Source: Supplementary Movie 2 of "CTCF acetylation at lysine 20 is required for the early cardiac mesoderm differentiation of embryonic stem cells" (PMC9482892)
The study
The authors ask whether CTCF is acetylated at lysine 20 and what this residue does. Using CRISPR/Cas9 they made mouse embryonic stem cells (line E14Tg2A) in which lysine 20 is replaced by arginine (K20R), and let mutant and wild-type cells differentiate as embryoid bodies (EBs), made from hanging drops of 1,000 cells in serum medium without LIF.

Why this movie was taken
It is one of two movies used to compare live wild-type and K20R EBs. The caption gives no genotype; from the order in the text, Movie 1 is probably wild type and this one K20R, but this is not certain. The text suggests day 8 of differentiation. The image appears to be transmitted light with no fluorescent marker; the dark rounded bodies are EBs. Single panel; no clock, scale bar or label in the frames supplied, and the frame interval is not stated. Many frames are duplicates (573 frames).

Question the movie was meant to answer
What do the EBs look like at this stage, and do they show any contractile movement, and if so, how often and where?

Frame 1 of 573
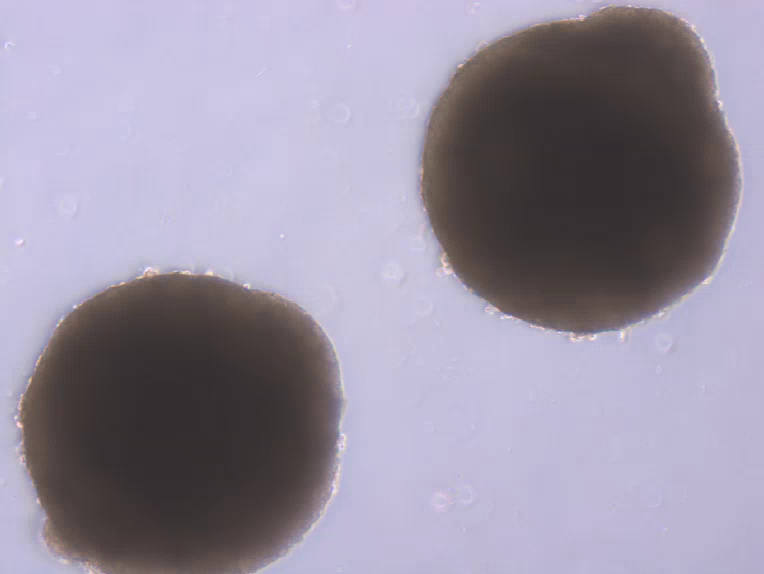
Each embryoid body is a ball of mouse embryonic stem cells that, without LIF, leave pluripotency and differentiate together, held by cadherin adhesion. In other EB cultures, an outer endoderm-like layer forms and some inner cells become mesoderm, then cardiomyocytes; by about days 7 to 10 these often beat spontaneously. Membrane pacemaking and calcium release drive their sarcomeres, and gap junctions spread each beat through a patch. CTCF anchors chromatin loops that help connect enhancers to lineage genes, so losing the acetylatable lysine 20 could shift which fates emerge or when. Beating is thus a functional readout of cardiac differentiation; this is probably the K20R line, though the caption does not confirm it.

Here, two separate EBs have grown into compact, multilayered tissues, so thick that transmitted light barely passes their cores. Their mostly smooth, continuous margins suggest a cohesive surface layer, while a broad lobe on one and a small bud on the other point to uneven growth or, possibly, local tissue differences. Small rounded bodies at the rims are probably loosely attached or dying cells. Neither EB shows an obvious large cyst. A still image cannot reveal contraction, and the opaque cores mean that any beating must be read mainly from displacement of the margins.

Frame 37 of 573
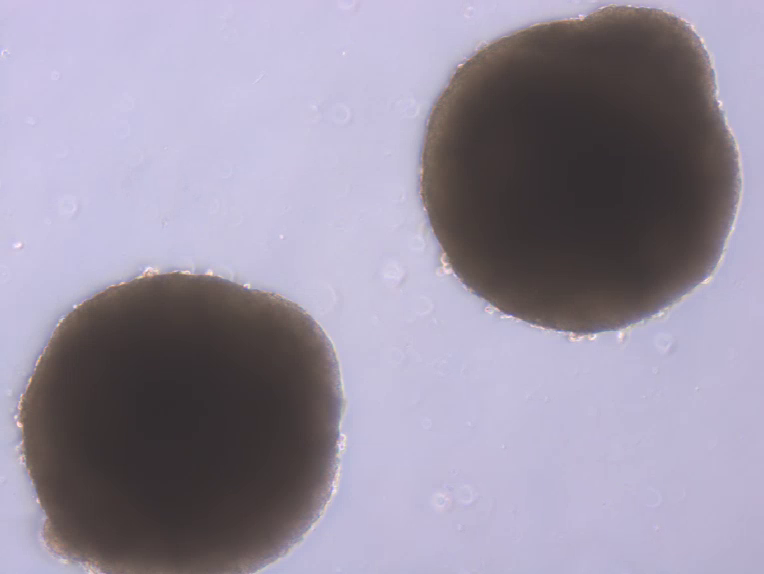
Neither embryoid body visibly contracts over this stretch. Their margins, including the broad lobe on one and the small bud on the other, hold the same outline, and the rounded cells at the rims keep essentially the same places. A few free particles in the medium shift slightly, so the recording is live, and the tissues' stillness is not just a repeated frame.

This quiet has several possible explanations. Cardiomyocytes may be absent or too immature to pace themselves. A beating patch may be resting between beats, or it may be too small or too deep to move the surface of such a thick, passive tissue. Brief twitches could also fall between the moments examined, and with no known frame interval the pause cannot be expressed as a beat rate. So far this shows only no detectable contraction at the margins; it does not show that cardiac differentiation failed, or link the stillness to K20R.

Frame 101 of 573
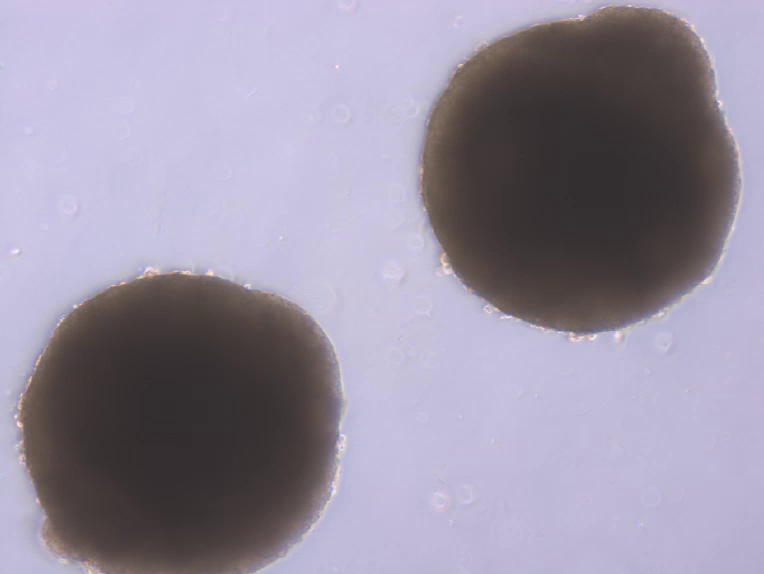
Neither embryoid body contracts over this stretch. The lobe, the bud and the main margins hold their outlines, and most rounded cells along the rims keep their spacing. Those attached cells are useful natural markers, because a shortening cardiomyocyte patch near the surface should tug them inward and let them recoil.

The nearest thing to a twitch is a one-frame shift at frame 82, when both bodies jump the same way by less than half a percent of their radius and then return. The bodies are separated by medium and neither changes shape, so the dish or the recording was probably jolted; two independent beating patches would not be expected to fire in the same frame.

A few free particles in the medium drift slowly, and a pale rounded body under the lobed one begins to slip the same way. This is better explained by gentle fluid flow or settling than by beating, which would be expected to displace nearby material back and forth. Frequent, sustained contraction strong enough to move the margin is now less likely, though a slow pacemaker or a weak patch buffered by thick tissue is not excluded.

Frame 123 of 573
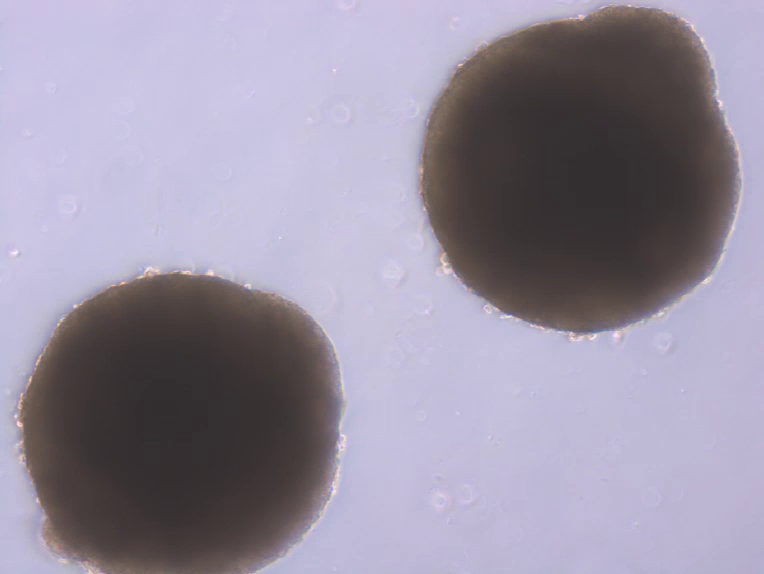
Neither embryoid body contracts detectably over this short interval. Closely spaced moments show no inward tug and recoil of the lobe, the bud or the rounded cells clustered along the margin, and the clearest change is slight drift of tiny particles in the medium between the two tissues. This makes a quick, margin-moving twitch within this interval less likely, though a very small or deep one could still go unseen.

How much the quiet means depends on real time. In other mouse EB cultures, young cardiomyocyte patches often beat around once or twice per second, though some are slower or pause between bursts. If this was filmed at ordinary video speed, the interval could lie within a single rest between beats, while cells slowly depolarize toward their next action potential. It therefore still cannot separate absent cardiomyocytes from resting ones.

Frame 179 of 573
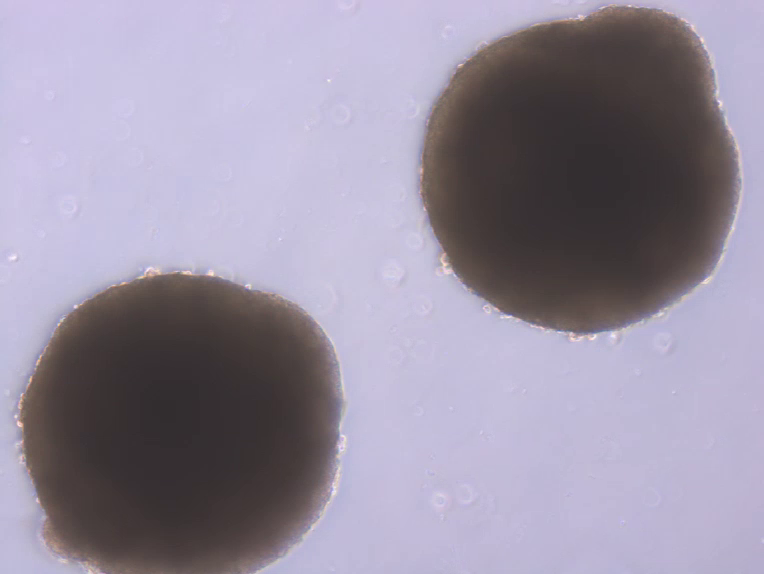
Both embryoid bodies stay free of contraction through this interval, with no tug and recoil at the lobe, the bud or any visible stretch of margin. Neither rocks back and forth. That adds a little to the earlier evidence, because a strong beating patch, even one hidden on the underside or in the opaque core, could jolt an unanchored body.

The budded body is not perfectly fixed, however. Its whole rim, with the attached cells, is turning very slowly in one direction, about a third of a degree since the movie began, while the lobed body does not turn. A steady turn without a return stroke is not a beat; it shows that this body is at most loosely held, so it should be free enough to rock if a patch were pulling.

One pale rounded body just below the lobed embryoid body slips slightly sideways while its neighbours on the rim stay fixed, so it is probably a shed cell or debris rather than part of the tissue. It shows no return stroke, and other free particles drift too, which fits fluid movement. The tissues show no measurable growth or reshaping. Infrequent beats or immature cardiomyocytes remain possible.

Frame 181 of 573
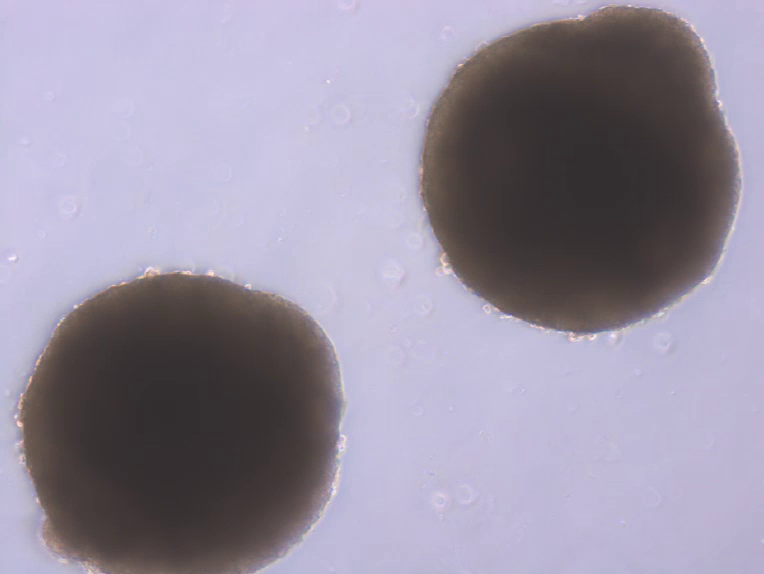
Neither embryoid body begins or relaxes from a visible contraction across these consecutive frames. The lobe, the bud and the rounded cells along both rims hold position, and only a few specks in the medium shift very slightly, without pulling on the tissue margin.

The value of this check is its fine time step. In other cultures, a cardiomyocyte twitch usually takes a few tenths of a second to shorten and relax, as calcium rises, engages the sarcomeres and is pumped away again. If this was filmed near ordinary video speed, such a twitch would span several frames, so one already under way should show as partial displacement of the surface. None is seen here, but so brief a window, further shortened by duplicate frames, says almost nothing about beat rate or whether cardiomyocytes are present.

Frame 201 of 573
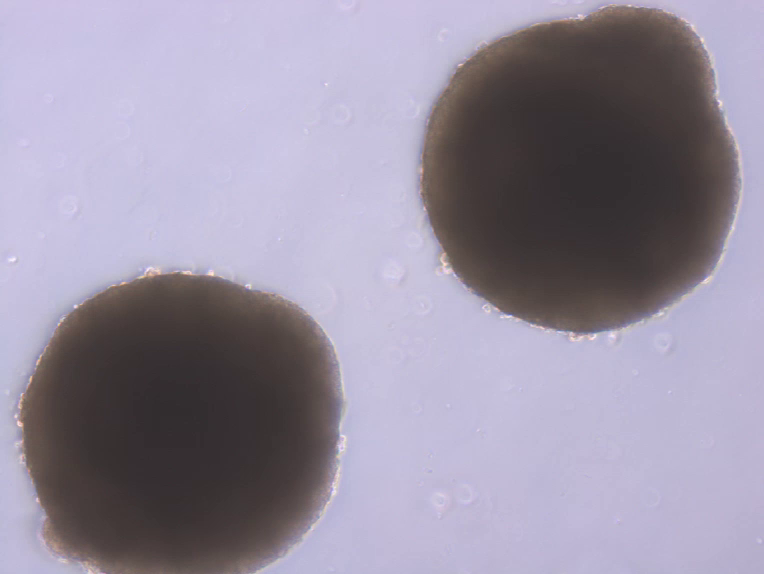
Both embryoid bodies remain quiet, with no contraction at the lobe, the bud or the rounded cells along the upper rim of the budded body. The only movement is in the medium, where a few small free particles drift slightly without any back-and-forth stroke.

The two bodies are separated by medium, so no gap junctions can link them, and any pacemaker cells in one should fire independently of those in the other. Coincident rests in both are therefore a somewhat less likely explanation as the quiet continues, although slow rhythms could still produce them. A shared cause fits more easily: both may lack enough mature cardiomyocytes to move their surfaces, or both may be slowed by the same conditions, such as cooling outside the incubator, which slows pacemaker currents and calcium cycling. These frames cannot separate those possibilities, or tie the quiet to K20R.

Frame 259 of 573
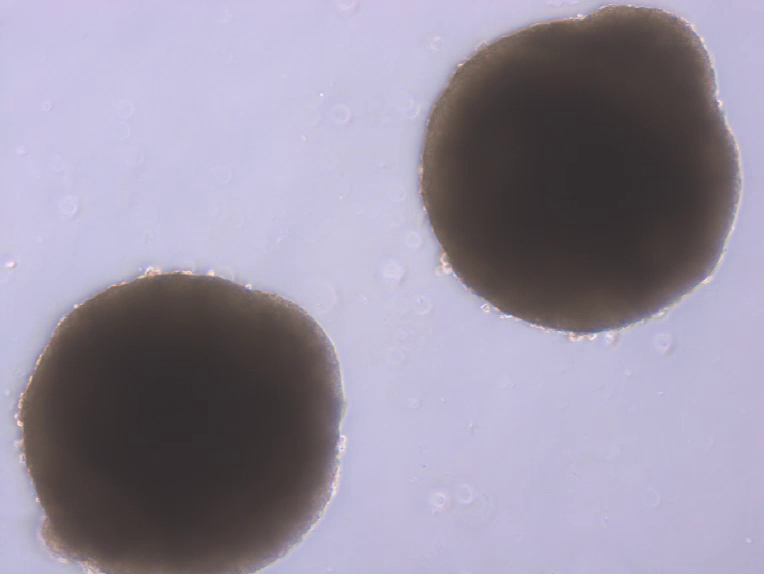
Neither embryoid body contracts detectably over this longer stretch: the lobe, the bud and the cells clinging to both rims show no inward pull and no recoil. This adds to the case against frequent, margin-moving beating.

The medium gives some mechanical context. Many free specks, on both sides of the lobed body, drift slowly from the lobed body's side toward the budded one, without reversing. That fits a weak bulk current, perhaps thermal convection, rather than fluid pumped by either tissue. Most larger rounded cells between the bodies stay nearly in place, so they have probably settled on the dish.

The lobed body also stays put against the current, resting by its weight or attached. The budded body goes on turning by a small fraction of a degree, carrying its rim cells with it, so it is probably resting loosely rather than firmly stuck. Loose contact would let a strong patch rock the whole body as well as dent its margin, and neither response appears.

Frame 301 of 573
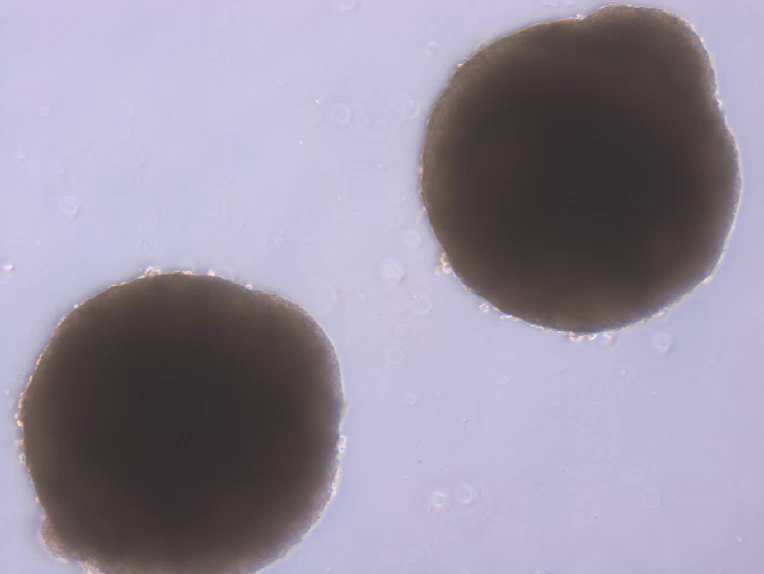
Both embryoid bodies stay mechanically quiet, with the lobe, the bud and the rim cells holding position at each moment examined, including the cell clusters along the lower margin of the lobed body. If playback is close to ordinary video speed, this stretch lasts about one to two seconds and was checked several times per second. A patch beating once or twice per second should then have tugged the margin at least once, so a strong, regular surface rhythm now looks unlikely, though a slower or deeper one remains possible.

Specks continue drifting in the same general direction, which supports a weak current.

Neither body has a visible skirt of cells migrating out over the dish, so any attachment is probably slight. In many protocols, beating is scored after plating, when outgrowth thins the tissue and exposes cardiomyocyte patches. In these thick, rounded bodies, small patches could be masked, so stillness does not establish failed cardiac differentiation.

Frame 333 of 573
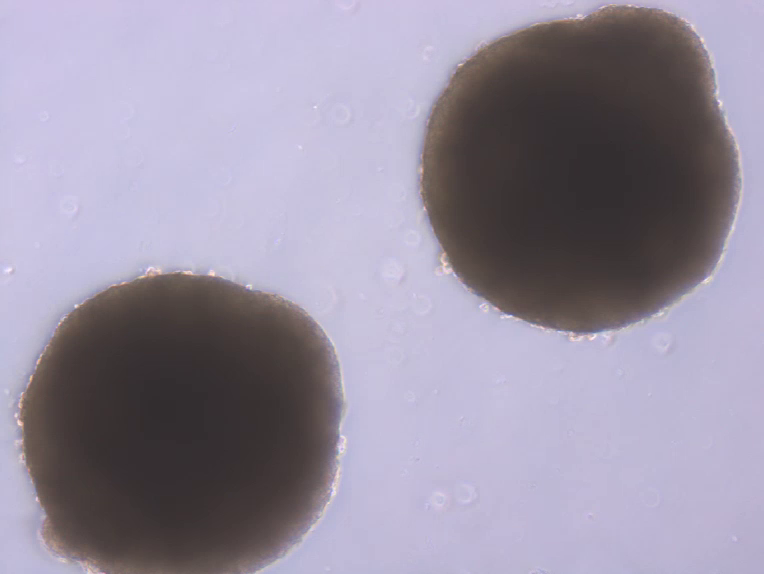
Neither embryoid body contracts detectably in this interval. The lobe, the bud and the cell clusters under the lobed body keep their positions relative to the margin at every moment examined. If the movie plays near real time, the quiet now adds up to more than ten seconds. That makes simple rest between regular beats harder to invoke, although in other EB cultures immature cardiomyocytes can fire in bursts separated by pauses this long, and brief twitches could have been missed.

The tissues also show no slower squeezing or relaxation, so any resting actomyosin tension at their surfaces appears balanced over this time. That steady tone is normal for cohesive tissue and needs no cardiomyocytes. Free specks keep drifting slowly in one overall direction while settled cells stay put, again fitting a weak current rather than tissue-driven flow. Stillness alone does not identify the fates inside or their dependence on K20.

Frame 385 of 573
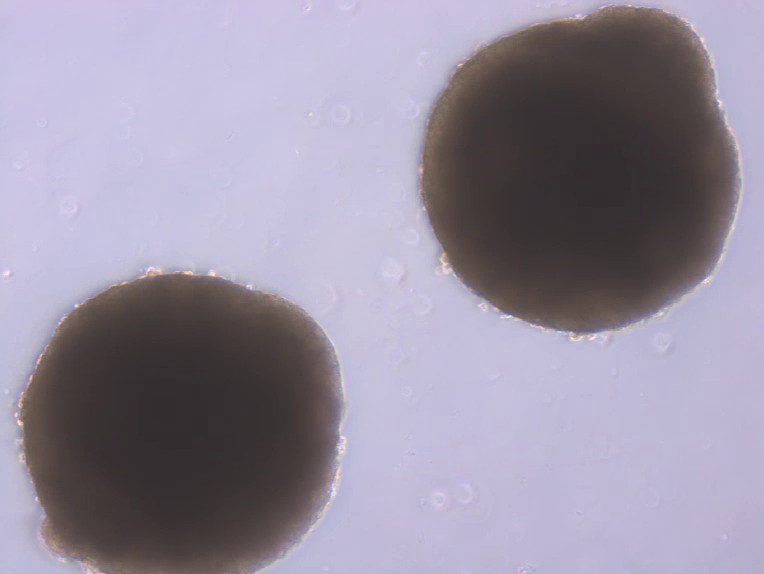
Both embryoid bodies remain without contraction, with no tug or recoil at the lobe, the bud or the rounded cells seated under the lobed body. Slow passive movements continue instead. The budded body turns about another fifth of a degree with its rim cells, and the pale loose body under the lobed one slides on toward a neighbouring rim cluster without a return stroke. The free specks advance in small steps toward the budded body's side without reversing.

A beating surface can move nearby material: in the companion movie from this study, an embryoid body that lurches rhythmically also shifts settled cells close to it in the same rhythm. No such pulse appears around these two bodies, so a steady current remains the better explanation.

If cardiomyocytes are present, their neighbours could be part of why they are silent. In other heart-cell cultures, non-excitable cells joined to a small pacemaker group through gap junctions draw off its depolarizing current, so the group may fail to reach threshold or fail to spread its beat. An unlabelled surface view cannot distinguish such loading from absent cardiomyocytes, or trace either to K20R.

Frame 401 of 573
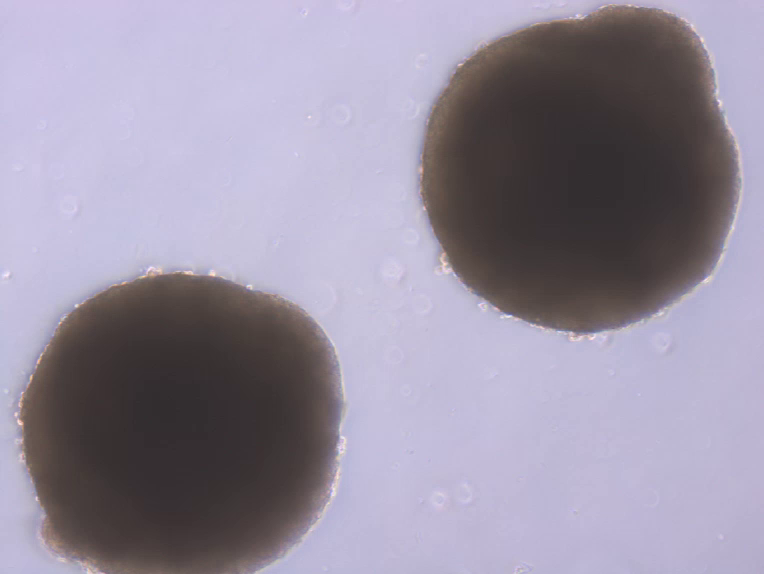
Neither embryoid body contracts detectably over this interval. The lower margin of the lobed body and the cell clusters attached to it stay in register at every moment examined, while free specks in the medium creep a little further in the same overall direction without reversing. The tissue is still passive against a weak current.

If playback is near ordinary video speed, this stretch lasts only about half a second. A patch beating once per second could rest through all of it, so this adds only slightly to the longer quiet record.

The cohesive surface also limits what stillness can tell us. Tight adhesion and matrix probably stiffen the outer layers, so a few weakly contracting cells could shorten against them without denting the margin. Calcium imaging or cardiac troponin staining would separate silent or masked cardiomyocytes from absent ones; this unlabelled view cannot.

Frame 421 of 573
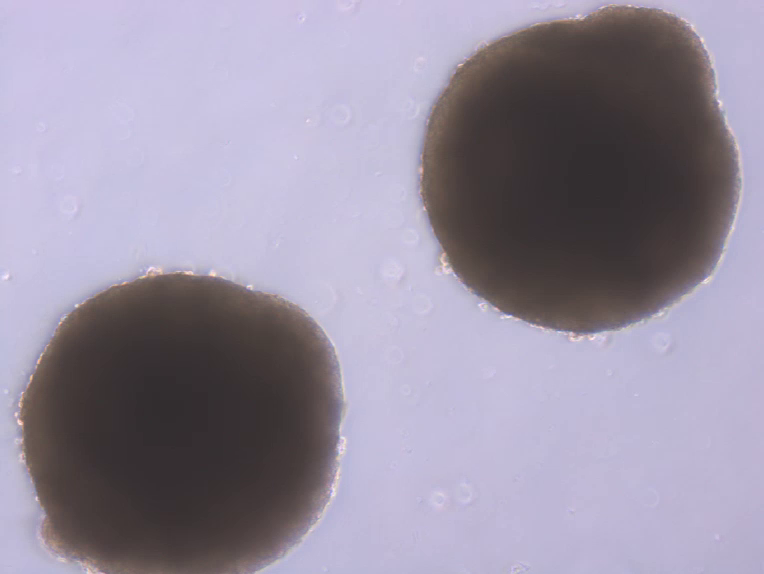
Neither embryoid body contracts detectably over this interval. The lobe, the bud and the cell clusters beneath the lobed body keep their positions at every moment examined, with no inward pull or recoil. Free specks on both sides of the lobed body, and beyond the far side of the budded one, still creep the same way without reversing, so the medium carries them while the tissues stay passive.

The added time is short, so it only modestly strengthens the case against a frequent rhythm at the surface. Stillness also says little about the state of the cells inside. In other large embryoid bodies, oxygen and nutrients reach the core poorly, and cells there can become stressed or die, which could limit any cardiomyocytes deep inside. The cohesive rims here give no sign of the tissue breaking up, but the opaque cores hide whether that is happening.

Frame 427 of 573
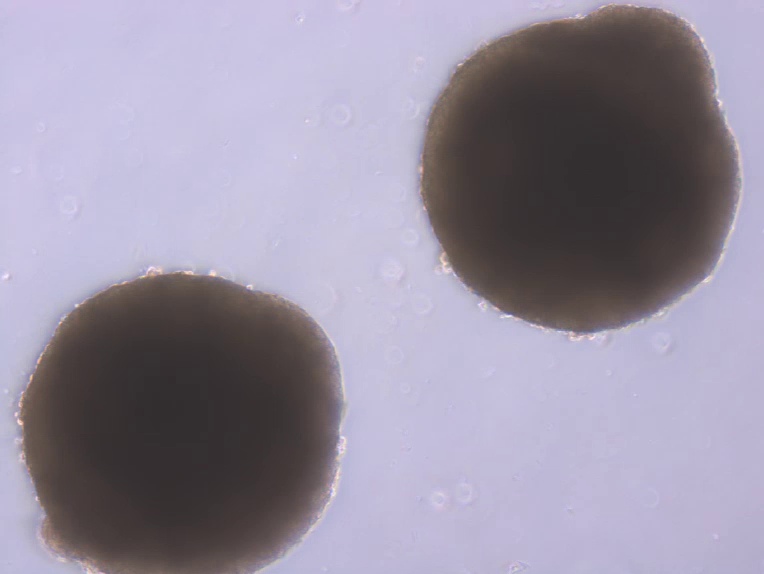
Neither embryoid body starts, holds or relaxes a contraction across these consecutive frames, although both shift slightly at the last one. The two bodies move the same way in the same frame, by about a third of a percent of their radius, and return at once without changing shape. Since no tissue connects them, a small jolt of the dish or the recording explains this better than two patches beating in unison.

The shift also shows how small a movement could be detected. The free specks creep only a fraction of a rounded cell's width toward the budded body's side, and a displacement of the sharp tissue margin of similar size can be followed. In other EB cultures, an established beating patch often moves its surface by more than this as many coupled cardiomyocytes shorten together. Any contraction under way here must be smaller, or buried too deep to reach the edge.

At ordinary video speed this interval is only a fraction of a second, so it barely changes the case against slow or intermittent beating.

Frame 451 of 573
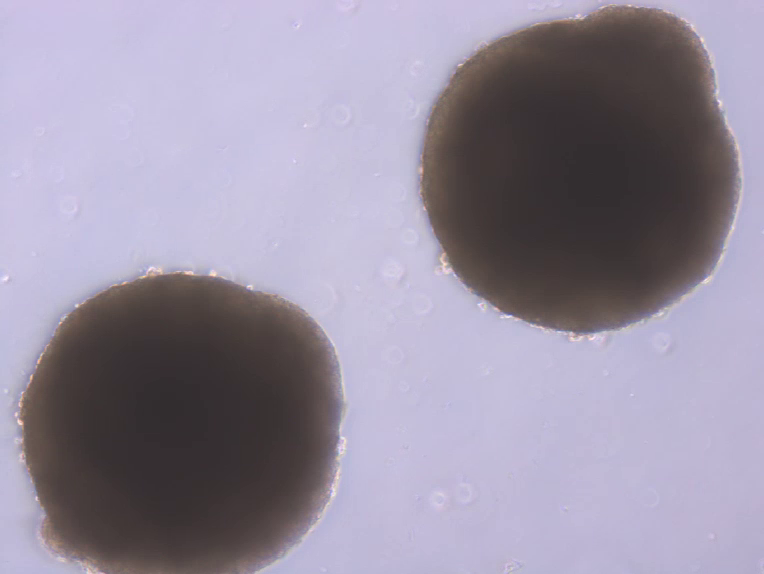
Neither embryoid body contracts detectably over this interval. The cell cluster on the lobed body's flank and the clusters seated beneath it stay fixed to the margin, while the pale loose body beside them keeps slipping toward its neighbours, now nearly overlapping one cluster. Free specks still creep in small steps toward the budded body's side without reversing. The seated cells do not move with them, so they are held by adhesion, and nothing in the tissue pulls on them.

Even a true absence of beating here would describe only these two bodies at one age. In one other mouse study, plated wild-type embryoid bodies began to beat only from day 8 [PMC10729424]; in another, those kept floating for 8 days and then plated first beat on day 12 [PMC5347996]. Delayed differentiation, lost differentiation and ordinary variation between bodies would therefore look alike here. Separating them would need counts over several days in both genotypes.

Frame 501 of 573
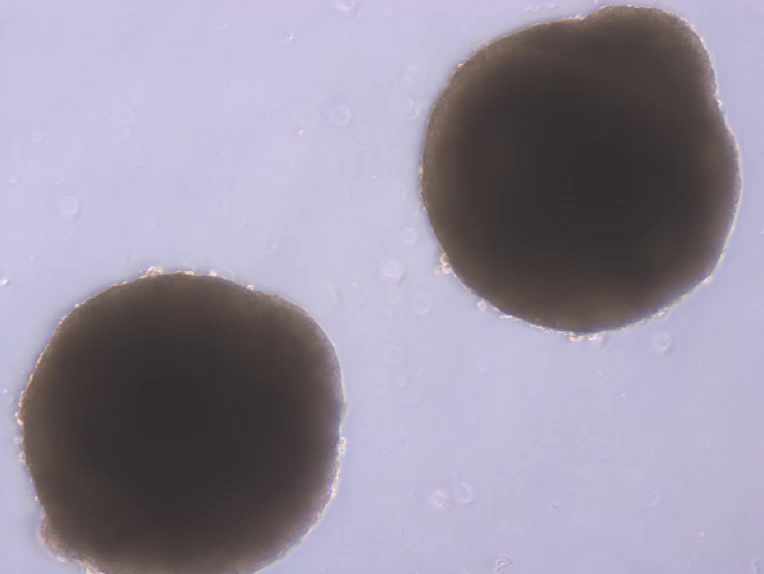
Neither embryoid body contracts detectably over this longer interval. On the lobed body, the cell clusters along the lower margin neither move inward nor recoil at any moment examined, and the bud and upper rim of the other body also hold their places.

If playback is near ordinary video speed, this stretch lasts about two seconds. A regular pacemaker could stay hidden if each check happened to fall in the relaxed phase between beats, but the spacing of checks has varied through the movie, so one steady rhythm is unlikely to have escaped every time. Irregular or rare beats remain possible.

The drift is not uniform, which refines the earlier notes: specks between the bodies slide obliquely past them, while those below the lobed body move mainly sideways. The medium is probably turning around the two bodies or circulating by convection, and the steady creep still shows no pulse that would point to beating tissue.

